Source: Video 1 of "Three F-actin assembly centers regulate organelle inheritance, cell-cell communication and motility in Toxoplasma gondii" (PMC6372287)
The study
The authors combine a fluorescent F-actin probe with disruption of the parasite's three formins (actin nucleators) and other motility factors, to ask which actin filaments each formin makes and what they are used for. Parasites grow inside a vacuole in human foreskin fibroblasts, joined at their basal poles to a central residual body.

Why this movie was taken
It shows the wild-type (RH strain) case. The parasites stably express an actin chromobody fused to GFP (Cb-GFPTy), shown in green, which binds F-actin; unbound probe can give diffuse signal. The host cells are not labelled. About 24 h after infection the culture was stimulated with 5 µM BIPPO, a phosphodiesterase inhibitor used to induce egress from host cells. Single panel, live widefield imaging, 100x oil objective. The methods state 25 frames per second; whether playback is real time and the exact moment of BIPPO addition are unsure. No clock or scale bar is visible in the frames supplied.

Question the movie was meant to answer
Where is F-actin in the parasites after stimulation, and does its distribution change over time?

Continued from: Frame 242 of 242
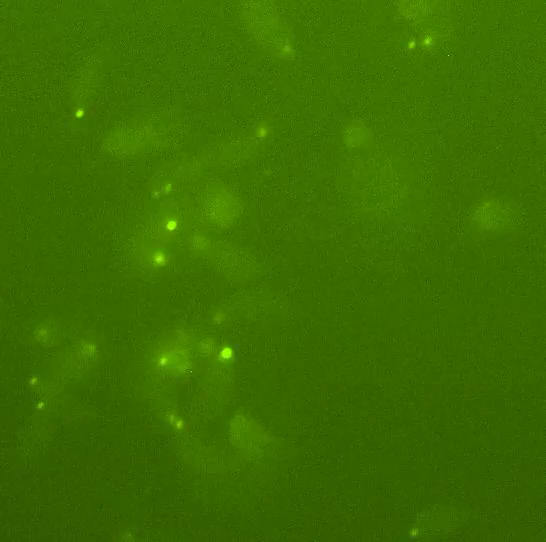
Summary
*Toxoplasma* sister cells share an F-actin centre while they remain joined at their basal poles. When they become motile, that arrangement gives way to an actin focus at each cell's rear. In frames 1–9 both vacuoles stay clustered around bright chromobody centres, probably residual bodies. By frame 25 one centre splits into spots and a parasite shifts away; by frame 45 a dim ring is left where that centre was. The other vacuole loosens by about frame 63. From frame 52 onward parasites glide apart with trailing spots, which persist through turns (frame 74) and follow neighbours sliding in opposite directions (frame 126). Between frames 151 and 242 these foci gather, fade and recover. Ionophore-induced egress in other work followed the same sequence: network collapse, actin at the rear of leaving parasites, residual body left behind (PMC5375643).

BIPPO raises cyclic nucleotides, which in other work activates protein kinase G, calcium release and the actomyosin motor. Rearward flow would explain the foci. Every sixth frame repeats the one before, leaving about 202 distinct images, or about 8 s at 25 per second. The leading parasite covers a body length in about ten of them. With a typical 7 µm body that would be more than 15 µm/s, far above the 0.6 µm/s mean and 2 µm/s maximum measured in a 3D gel (PMC3906025), so playback is probably accelerated. Host-membrane crossing is not visible.

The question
The movie answers it largely. Visible F-actin changes from shared centres (frames 1–9) to mainly posterior foci in moving parasites (frames 52–242). Frames 74 and 126 are the strongest evidence for polarity. Frames 151–182 show gathering in one cell whose outline and total signal stay steady, while it pivots more than it advances. The focus is not universal or constant, as frames 151 and 208 show.

The source of the rear actin is not settled. In a companion movie, parasites lacking formins 2 and 3 start without bright shared foci but still gain rear foci, so neither formin 3 nor a retained bright centre is required. Apical F-actin remains unproven: one parasite carried a spot at each end around frames 87–126, but focus and overlap interfered. Widefield views could miss weak cortical filaments. Without a known BIPPO time or an untreated control, the change cannot be tied strictly to the drug.

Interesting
1. Rear actin seems only loosely linked to speed. Stopped parasites keep bright foci (frames 126, 232), others glide with weak ones (frame 208), and one focus gathers before sustained gliding (frames 151–182). Another companion movie shows a nearly stationary parasite whose focus almost doubles in brightness. The focus may be a slowly dismantled store rather than a measure of motor output. I am moderately confident; tracking in fast 3D with a cytosolic reference dye, plus photobleaching of foci, would test it.

2. Each vacuole leaves a dim ring, about a quarter of a body length across, near its former actin centre. Both keep their width while parasites leave, and one is still there at frame 242, whereas a focus that drifts out of focus (frames 90–126) broadens and fades. They are probably abandoned residual bodies that retain some actin. Confidence is moderate; a residual-body or membrane marker with z-stacks would confirm it.

3. The two vacuoles respond out of step, although sisters within each loosen at roughly similar times. Shared cytoplasm may synchronise calcium signalling within a vacuole. The lag is clear, but its cause is a guess, and uneven drug arrival is possible. Imaging a calcium reporter across many vacuoles, with and without formin 3 or the connections, would test it.

